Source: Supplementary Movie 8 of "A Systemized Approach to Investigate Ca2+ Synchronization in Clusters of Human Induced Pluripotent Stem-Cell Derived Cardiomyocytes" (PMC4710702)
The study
The authors differentiate human induced pluripotent stem cells (reprogrammed from an adult man's skin fibroblasts) into cardiomyocytes via embryoid bodies (EBs). They compare maturation inside EBs with culture "on plate" after the EBs are broken up, over 4 weeks.

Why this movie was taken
It is part of the basic description of cells after EB disaggregation. A 0-week EB (day 8 of the differentiation protocol) was gently dissociated with trypsin and cell dissociation buffer, and the cells and small clumps were seeded on gelatin-coated glass in RPMI-ITS medium. The movie is a small area of a larger field. Single panel, transmitted white-light (brightfield) imaging with a 10x objective on a microscope inside the incubator; no dye or fluorescent marker. One frame every 20 min for about 48 h after plating; the yellow clock gives minutes (0 to 2860). No scale is stated for this crop.

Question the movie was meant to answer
What do individual cells from a disaggregated EB do on the culture surface during the first 48 h after seeding?

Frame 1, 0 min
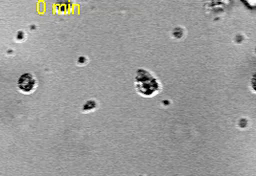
These cells come from a day-8 human embryoid body, a mixed tissue in which early cardiomyocytes normally sit among progenitors and other cell types, held together by cadherin junctions and matrix. Trypsin and dissociation buffer have just cut those attachments, probably clipping some surface adhesion proteins as well. Detached cells round up because cortical actomyosin tension is no longer balanced by adhesion. To recover on gelatin, they must rebuild integrin contacts with the denatured collagen and any matrix they deposit, then push out actin-driven lamellipodia, spread, and perhaps crawl and re-form junctions with neighbours. The movie asks which of these steps isolated cells manage over two days.

At the start, none has visibly spread. The cells are compact with sharp, halo-like edges, as expected of thick, rounded bodies refracting unstained light, and no flat skirts or protrusions surround them. The larger, lumpy, pear-shaped body near the centre could be one large cell with a blebbing surface or a small clump that escaped full dissociation; its outline alone cannot decide. The smallest dark bodies could be shrunken dead cells or fragments. Most bodies sit well apart, so early behaviour should mainly reflect cell–substrate adhesion. Without a marker, cardiomyocytes cannot be identified, and firm attachment cannot yet be judged.

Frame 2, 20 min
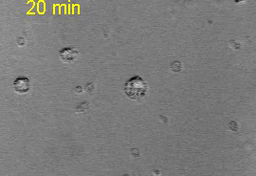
The cells are still in the settling stage: most have not gripped the gelatin firmly enough to hold their place, and none has clearly begun to spread. Neighbours have shifted by unequal amounts, and a sizeable rounded body now sits between the left-hand cell and the central body, where there was none before. A uniform stage shift cannot explain this, so loose cells are probably sinking, rolling or drifting in the medium. Crawling is unlikely without visible protrusions, although 20-minute gaps make individual small cells hard to track.

The central body, if it is the same one, has gone from pear-shaped to nearly round. A single cell would do this as cortical actomyosin tension smooths out blebs left by dissociation, and a clump could do it as surviving cadherin contacts pull its cells together; simply turning over would look similar. The halos weakened across the whole field, which suggests a focus change, so their loss is not evidence of flattening. Integrin contacts may be starting to form, but brightfield cannot show them.

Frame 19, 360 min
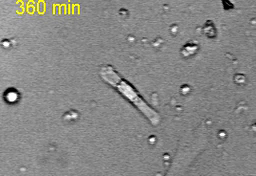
The central body has gripped the gelatin and broken symmetry, turning from a sphere into a long bipolar rod. It stayed round and nearly in place from 80 to 260 min, was slightly oval by 280 and a short spindle by 300, and by 360 measured roughly three to four times its former diameter. Both ends advanced about equally around a fixed middle, so this is spreading along one axis, not crawling. The slow phase probably reflects recovery of surface integrins and maturing adhesions; actin-driven protrusion then anchors at two poles while actomyosin narrows the flanks. The paler ends look thinner than the refractile middle. The smooth sphere and unified stretching make a single large cell more plausible than a clump, although cross-lines within the rod could be cell borders.

Another cell spread earlier: a very thin, flat process entered at the lower edge by about 160 min and had broadened by 300, so slow attachment is not universal. The left-hand cell holds its position but remains round, so staying put does not guarantee spreading. Most smaller bodies also remain compact, and some come and go, suggesting weak attachment. Elongation alone does not identify a cardiomyocyte.

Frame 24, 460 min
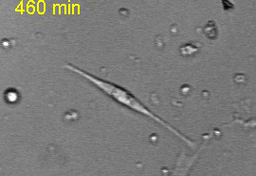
The central cell keeps spreading along a single axis and has roughly doubled in length in 100 minutes, turning from a blunt rod into a tapered spindle. Both tips advanced steadily by similar amounts while the thick middle barely moved, so it is still stretching rather than migrating, although its long axis swung somewhat as the tips found new anchorage. The ends narrowed into thin processes, as expected if adhesions form mainly at the tips while actomyosin draws in the flanks; microtubules probably stiffen the shafts. The cross-lines stay in the thick middle and do not spread along the lengthening processes, which fits the edges of a nucleus, without excluding two or more cells.

The lower tip flared slightly as it neared the very thin, flat cell at the lower edge, whose own leading margin had narrowed toward the same place. Another irregular, flattened process appeared at the right edge from about 420 min and by 460 sends a fine strand toward the same spot. Contact is possible, but a junction cannot be shown. The left-hand cell remains round.

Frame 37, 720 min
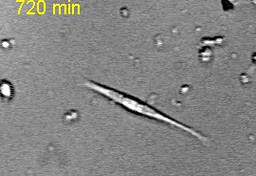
The central cell has moved from stretching to shuttling its cell body between two poles. Until about 600 min the thick body slid toward the lower tip, which held nearly still, while the opposite process drew out thin and long until 540 min. That trailing process then shortened in two steps, once at 540–560, leaving a kink, and again from 600 to 660. This probably means its adhesions released in turn and myosin II pulled it in, while the lower adhesions held. The body then reversed, sliding back toward the upper end, which thickened and advanced again by 720 min as the lower process thinned and lengthened. Traction therefore probably alternates between competing poles, without stable front–rear polarity, so net movement is small.

The cross-lines travel with the body, so they may be nuclear edges, though cell borders remain possible. The thin flat neighbours have left the field, so no lasting junction formed. The left-hand cell, still compact, has shifted and become oval; drift or early crawling could explain this.

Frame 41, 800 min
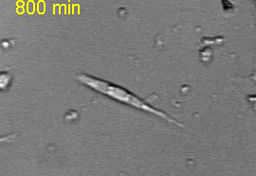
The central cell has completed the opposite half of its shuttle: the upper pole now leads and the lower process has become a retracting tail. The body slid toward the upper end, which advanced mainly by 740 min and then broadened, while the lower tip held and its shaft was drawn thin until 760 min. That tip then pulled back over the next two frames, shortening the whole cell by about a fifth. This order suggests that forward traction stretched the tail until its adhesions weakened, letting myosin II and elastic recoil draw it in. Having now retracted each end in turn, the cell can evidently reverse polarity.

A single oval outline within the thick body, probably a nucleus, moves with it and favours one cell. The weaker halo appears across the field, so it does not show flattening. The left-hand cell has shifted steadily and become less regular, making early crawling more plausible than drift, though the crop hides part of it. A slender process, probably from another spread cell, enters below it.

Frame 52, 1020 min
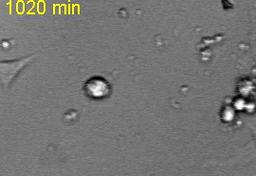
The central cell has dismantled its spindle shape and rounded up, probably to enter mitosis. The lower tail kept retracting and was almost absorbed by 920 min, while the upper tip held nearly still until about 980 min. Only then did the remaining short lens draw in, becoming a refractile sphere by 1020 min, about a quarter of its former length. This order suggests that adhesions were lost first at the tail, then at the front, before cortical actomyosin and osmotic pressure rounded the body. Its smooth outline without blebs argues against apoptosis, but simple detachment remains possible; two daughters would settle it.

The left-hand cell has finally spread: it was round at 840 min, put out a point by 860 toward the upper side, and became a thin, flat triangle by 1020. The paper's wider movie of the same dish shows this is the same cell all along, so it attached about ten hours later than the central cell. Refractile spheres gathering at the right edge since 980 min shift together, probably as a loose clump.

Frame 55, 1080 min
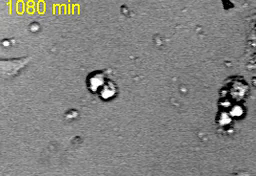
The central cell has divided, confirming that its rounding was entry into mitosis rather than simple detachment. It was still a single sphere at 1040 min, but by 1060 two refractile daughters of similar size sat pressed together. Spindle assembly and chromosome separation probably occupied the round phase, then an actomyosin ring pinched the cell in two within one 20-minute gap; chromosomes and furrow are not resolved. This strongly supports one cell over a clump, and makes nuclear edges the likelier source of the earlier cross-lines.

By 1080 min the pair has turned and packed closer, with a small projection beside the upper daughter, perhaps a bleb or first attempt at respreading. Abscission cannot be judged, and the stronger halo is field-wide. Division does not identify lineage, since early human cardiomyocytes can also divide.

The flat left-hand cell has withdrawn its lower corner. The right-hand clump stays together while its cells rearrange and shift, so it is cohesive but probably poorly anchored.

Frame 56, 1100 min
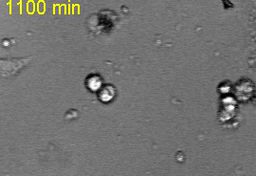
The two daughters are still in the rounded phase after division. They sit where they did at 1080 min, but now as two distinct, similar spheres touching over a narrow zone. Each has probably kept a tense actomyosin cortex and has not yet rebuilt enough integrin adhesion to flatten. A midbody may still link them, but brightfield at this scale cannot show it. The halo has weakened across the field, so part of the clearer separation is optical. The small projection beside the upper daughter is gone, with loose particles lying nearby, so it may have been debris rather than a bleb or respreading attempt.

The right-hand clump has rearranged again: its large granular cell now sits to one side of a column of smaller bodies. Its cells stay together without spreading, fitting cohesion with weak anchorage. The flat left-hand cell has pushed its tip forward slightly, so its substrate adhesion persists. A blurred, granular body above the daughters is new, probably floating debris or a dying cell.

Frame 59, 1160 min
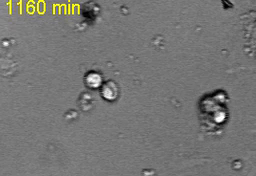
The daughters are leaving the rounded phase at different rates. The upper one remains a tight sphere, while the lower has become oval since 1120 min and by 1160 shows a paler rim around an off-centre refractile core. It may be relaxing its cortex and starting to rebuild adhesions, although no flat protrusion is visible and a tilt would look similar. Their contact has narrowed, but any remaining bridge is unresolved. The granular body beside them appears only at 1160, so it probably drifted in.

The right-hand clump moved as a unit toward the daughters, mostly by 1140. Its base then held nearly still while the upper cells closed over it, blurring their borders within one outline. Cadherin contacts and actomyosin probably drive this compaction, though rolling could contribute. The paler, granular base may be gaining a foothold, so anchorage could be improving.

The flat left-hand cell has withdrawn its pointed tip into a blunt edge, reversing its earlier advance; that protrusion evidently did not form lasting adhesions.

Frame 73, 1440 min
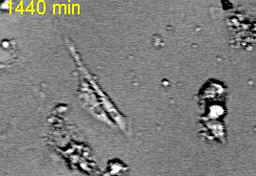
Both daughters have re-entered the spread state and remain together as a pair. The lower one led, confirming that its oval shape at 1160 min was early respreading: it was pointed by 1200 and a slender rod by 1260, its far end sliding past its round sister. That sister flattened between 1260 and 1300. From 1340 they share one spindle, lying side by side with a long upper process, and by 1440 a lengthwise line probably marks their border. Cadherin contact may hold them in register, though close packing would look similar. The first daughter elongated about 200 minutes after division, sooner than the mother did after plating, as expected if integrins no longer need replacing after trypsin. Their axis lies about 30° off the mother's last one, so they did not simply refill her footprint.

The right-hand clump gained and lost anchorage repeatedly: its base sent out a pointed process by 1220, dropped it at 1240 and regrew it by 1260; a second point and a flat process followed by 1360 and 1400. All had largely withdrawn by 1440, so contraction still competes with spreading. Granular, probably multicellular material has advanced from below. A fine thread joined it to the daughters' flank at 1320–1360 and was gone by 1400, so any contact was brief.

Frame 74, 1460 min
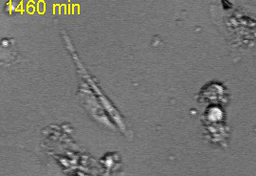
The granular, probably multicellular mass below the daughters is now pulling back, reversing its recent advance. Its leading end withdrew clearly in 20 minutes and became blunter and broader, while the interior shifted less and the refractile round cell beside it moved inward. These unequal, converging movements argue against simple drift. The likeliest explanation is that adhesions at the leading end gave way and actomyosin tension, passed between cells by cadherin contacts, drew the mass together. Part of it lies outside the view, so rolling cannot be excluded.

The paired daughters keep their shape and position, with the dividing line still between them. The long upper process reaches slightly farther, so its adhesions are holding. The right-hand clump stays in a column, though its cells shift slightly and the lowest ends in a small point. Its central cell remains a refractile sphere, which could be poorly spread or preparing to divide. The weaker contrast is field-wide, so it does not show that cells flattened.

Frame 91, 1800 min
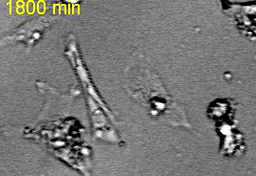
Neighbouring cells are now probing one another, but the contacts do not last. A very thin, flat cell carrying one or two refractile bodies entered between 1580 and 1640 min. By 1680 it had sent one process to the paired daughters and a longer one toward the right-hand clump. The first had withdrawn by 1700–1720. The second forked at the clump's flattened edge by 1700 and stayed against it until about 1760. Then the clump, a wedge with opposed points since 1520 while its upper cell stayed round, collapsed into a column within 20 minutes, opening a gap; by 1800 the process had shortened too. Contact inhibition of locomotion could explain this, though the clump has also retracted without a neighbour, so contractility overcoming weak adhesion is enough.

The daughters remain paired but are rearranging. The broader sister flattened until about 1640, then narrowed and extended up alongside the other, whose lower end thinned into a fine tail; by 1800 the two margins cross like a narrow X. The granular mass has re-advanced. Since 1780 it has pushed out a thin veil, probably lamellipodial, whose edge touches the pair by 1800; a junction is unproven.

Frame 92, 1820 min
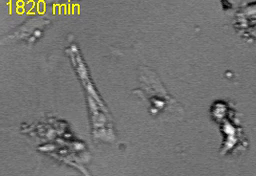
The granular mass is still protruding: its thin veil has not collapsed but swept on alongside the paired daughters. The refractile specks that marked its edge at 1800 min are gone from there, and a faint sheet with nearly parallel margins now runs up beside the pair to a pale patch close to their upper end, near the flat cell in the upper-left corner. So much advance in 20 minutes fits a very thin, fast lamellipodium gliding past the pair rather than sticking to it, which argues against a firm junction there. The body of the mass stays near the pair's lower end and keeps a narrow tail on the opposite side, so it is probably pulling in two directions.

Elsewhere retraction prevails. The thin flat cell has shortened its process toward the right-hand clump and narrowed on the opposite side, yet its refractile bodies stay in place. Withdrawal from both sides suggests general contraction or weak adhesion, rather than directed escape after contact.

The daughters stay together with the upper end anchored, while the fine lower tail of the slimmer sister draws in slightly. The right-hand clump remains a column; its lowest cell has narrowed into a point, perhaps beginning another foothold.

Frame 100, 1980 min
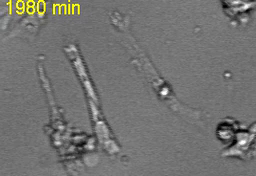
Protrusion is spreading through the group again, so the retraction of the flat cell and clump at 1820 min was a temporary phase. The granular mass's thin veil went on to the upper-left flat cell, reaching just below it by 1840 min, with a side arm curving to the daughters' upper shaft. By 1860 it had narrowed into a strand joining the two groups, which parted by 1880 and was gone by 1900. Its narrowing before breaking fits tension on a weak contact. The mass then extended a separate slender process in the same general direction, so it kept this polarity while replacing the protrusion. It again lies against the daughters' lower end, though adhesion is unproven.

The thin flat cell sent a long process away from the right-hand clump from 1840 min, fastest until 1920, and a shorter one back toward it. Its refractile body moved little, so this is bipolar stretching like the mother cell's. By 1980 the longer tip was thicker and slightly withdrawn, while the other neared the clump without clear contact.

The paired daughters briefly flared at their lower end, then narrowed into a straighter rod with the upper end held. The right-hand clump turned its lower point into a broader foothold while its upper cell stayed round, which makes poor spreading likelier than mitosis.

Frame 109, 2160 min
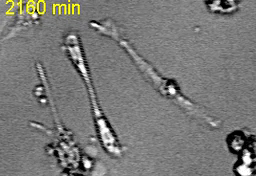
The paired daughters are separating their cell bodies while both ends stay anchored. From 2040 min the middle of their shared rod thinned, and by 2160 two thick bodies sit at opposite ends of a narrow shaft. The upper end advanced slightly while the lower held, so the sisters are probably sliding apart along one another, each pulling on its own adhesions. The shaft could be overlapping tails; cytoplasm redistributing within one cell would look similar if the other had left unnoticed.

The thin flat cell redirected its longer process toward the daughters' upper end, sending out a faint veil by 2080 that flared, then thickened by 2160 without clear contact. Its opposite process reaches toward the right-hand clump, which re-extended a pointed foot by 2080, then lost it by 2100 as it shifted away, before any visible touch.

The granular mass has drawn away from the daughters, again arguing against a durable junction. Its slender process thinned but held, and a second short one appeared by 2160. Stronger contrast is field-wide.

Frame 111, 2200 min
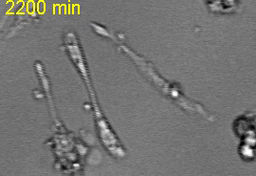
Anchored ends are holding while weaker protrusions are pulled in. The thin flat cell lost the veil behind its leading tip over 40 minutes, but the tip itself held and plumped into a small lens on a narrow neck. Cytoplasm probably filled the anchored end as the unattached lamella retracted or folded; the bead beside the neck could be a remnant or debris. Its opposite tip has pulled back slightly, and the right-hand clump has again rolled or shifted away while tightening its column, so contact has become less likely.

The granular mass withdrew its new short process within 20 minutes, while its longer one kept its tip in place and thickened, with a swelling along the shaft. The mass edged toward that tip, as expected if this adhesion now bears the traction.

The daughters' bodies stay at opposite ends and their rod lengthened slightly, supporting continued outward pulling, but the connecting shaft persists, so they have not parted. Weaker contrast is field-wide.

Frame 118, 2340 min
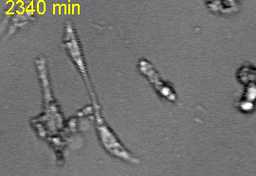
The thin flat cell has abandoned its spread state, losing both anchored ends almost together. It was still long at 2260 min, though its upper arm had thinned, and by 2280 was a short, refractile rod, which then shortened and thickened. Fine threads and faint patches mark its former reach, probably retraction fibres and membrane left where adhesions outlasted the withdrawing cytoplasm. So the plump tip that held at 2200 could not keep the cell spread. In HeLa cells, partial loss of adhesion is enough to trigger actomyosin-driven rounding, with retraction fibres left behind (PMC10165398), and a collapse within one 20-minute interval fits that. Rounding before mitosis is possible, as in the mother cell, but so is injury.

The granular mass moved toward its long process, whose tip stayed put while the shaft thickened, supporting traction on that adhesion. A tail now trails behind. The small beads between the mass and the daughters' shaft resemble those that hung beside the mass's long process before 2240; they regroup from frame to frame, so they are probably loose debris, not a cell arm or junction.

The daughters still pull outward: both outer ends have advanced and tapered, the lower one most, yet their shaft persists. The right-hand clump shifts back and forth without spreading, indicating weak anchorage.

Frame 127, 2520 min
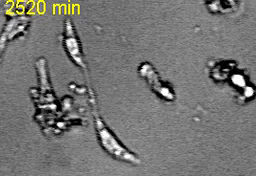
The daughters' tug-of-war has stalled: both outer tips hold where they were at 2340 min and the shaft persists, so adhesion and contractile tension seem balanced. The upper body looks more compact around an oval, probably its nucleus, although stronger field-wide contrast at 2520 exaggerates this.

The contracted cell beside them remains a short rod, neither rounding fully nor dividing. The mother went from sphere to daughters within about 80 minutes, so mitosis is now less likely than weak adhesion or injury.

The granular mass keeps hauling itself toward its fixed upper tip, its process shortening and broadening as the body closes in; its trailing tail swung toward the daughters by 2400. The beads near the daughters' shaft turned and shifted without joining either side for long, as loose debris or a detached fragment would.

The right-hand clump pivoted as a unit, its granular cell swinging toward the rod mainly after 2440 while the refractile cells kept their order: cohesive, still poorly anchored.

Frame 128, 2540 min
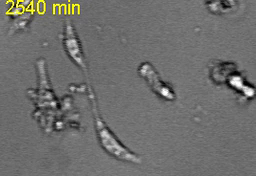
The clearest change is at the upper-left edge, where a partly hidden cell has let go of the surface on one side. At 2520 min its process ran down and out of view, but by 2540 only a short, ragged stub remains beside the body. Loss within one 20-minute interval suggests that its adhesions failed and actomyosin tension or elastic recoil pulled it in. The weaker contrast across the field could hide a thin remnant, but hardly the whole process.

The granular mass keeps its upper tip fixed while the arm facing the daughters shortens slightly, so traction still favours the upper adhesion. The small bodies near the daughters' shaft have only turned a little, as loosely attached fragments would.

The daughters hold both ends and their connecting shaft, so their stalemate continues. The contracted rod is also unchanged, without rounding or respreading. The right-hand clump remains cohesive with only slight rearrangement; its granular cell's paler look is not evidence of flattening.

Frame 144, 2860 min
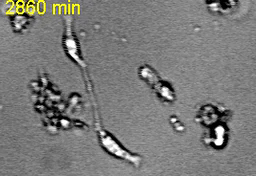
Forty-eight hours after seeding, the outcome is uneven: the daughters hold their adhesions while most neighbours stay contracted or loosely attached. Their outer tips remain fixed and the shaft persists, while the two bodies have become more compact, the lower drawing slightly outward. Its tip has flared into a small foot, probably a broader adhesion. Full separation is still unproven.

The granular mass lost the thick upper process, which split into thin strands by 2600 min and is now nearly gone. The strands are probably retraction fibres, so the adhesion that seemed to carry traction failed. The mass is increasingly beaded, possibly from blebbing or fragmentation, though stronger final contrast exaggerates this.

The upper-left cell finished retracting into a compact body by 2580. The right-hand clump swung toward the lower side as a unit between 2540 and 2640, then nearly stopped; its two refractile cells pressed together until their border blurred, suggesting compaction, although tilting could contribute.

The beaded fragment crossed the daughters' shaft at about 2740 and drifted past the contracted rod, supporting its identity as loose debris. Without markers or visible beating, no cell can be called a cardiomyocyte.

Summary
After enzymatic dissociation, these cells had to rebuild integrin adhesions, and the balance between adhesion and actomyosin contraction probably shaped what followed. At 0 min all were rounded. The central cell stayed round until about 260 min, was a bipolar rod by 360 and a long spindle by 460. Its body then shuttled between its two ends, and each end retracted in turn (540–800 min). It rounded by 1020 and had divided into two daughters by 1060. These respread from about 1200 and lay side by side by 1440. From 2040 their bodies apparently separated toward opposite ends of a shared rod, still joined by a thin shaft at 2860. Neighbours were less stable: a flat cell stretched (1840–2160), then collapsed between 2260 and 2280; the granular mass extended and retracted processes repeatedly; the right-hand clump cohered but gained only temporary footholds. Initially separate cells touched briefly, as when the flat cell's process met the clump (1700–1760) and the mass's veil reached the upper-left cell (about 1840–1860), but no contact lasted.

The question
Individual cells can attach, elongate, reverse polarity, divide, respread and probe neighbours, but these outcomes vary. The movie answers the question partly. The central cell's history is clear: rounded at 0 min, spread at 360–460, retracting its tail at 800, rounded at 1020, divided at 1060, with daughters respreading between 1200 and 1440. The left-hand cell spread only after 840 min, and others stayed rounded or lost their hold (2280, 2860). Only one small area is shown, so frequencies cannot be estimated, and the division is not typical: the movie's own caption calls it the only one the authors recorded after EB disaggregation. Cell type is also unresolved: there is no marker and no visible beating, and 20-minute intervals could not resolve beating anyway.

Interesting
1. The daughters stay joined by a shaft for over 13 hours (from about 2040 min). It could be overlapping tails, since their margins already crossed at 1800, an adhesive contact or, less likely after their earlier separate outlines, a persistent cytokinetic bridge. Confidence in persistence is high, in its nature low. Membrane and nuclear labels, N-cadherin and midbody staining, and dye transfer or photobleaching would test this.

2. The lower daughter elongated about 200 min after division, whereas the mother took about 300 min after plating. Intact integrins or deposited matrix could speed respreading. In other adherent cells, retraction fibres guide daughters back into the mother's footprint (PMC7614879), but this pair respread about 30° off her last axis. Confidence is low, from one lineage. Compare many cells after enzymatic versus enzyme-free dissociation, with surface integrin measured and the matrix varied.

3. Spread cells switch direction or collapse, and contacts fail, while clumps stay cohesive. Adhesion to gelatin may be too weak to withstand contractility; in HeLa cells, partial loss of adhesion is enough to trigger actomyosin-driven rounding (PMC10165398). Confidence is moderate for the behaviour, low for the cause. Traction microscopy, fibronectin or laminin coatings and mild myosin inhibition would test it, with lineage reporters and viability dyes to separate cell type and injury.

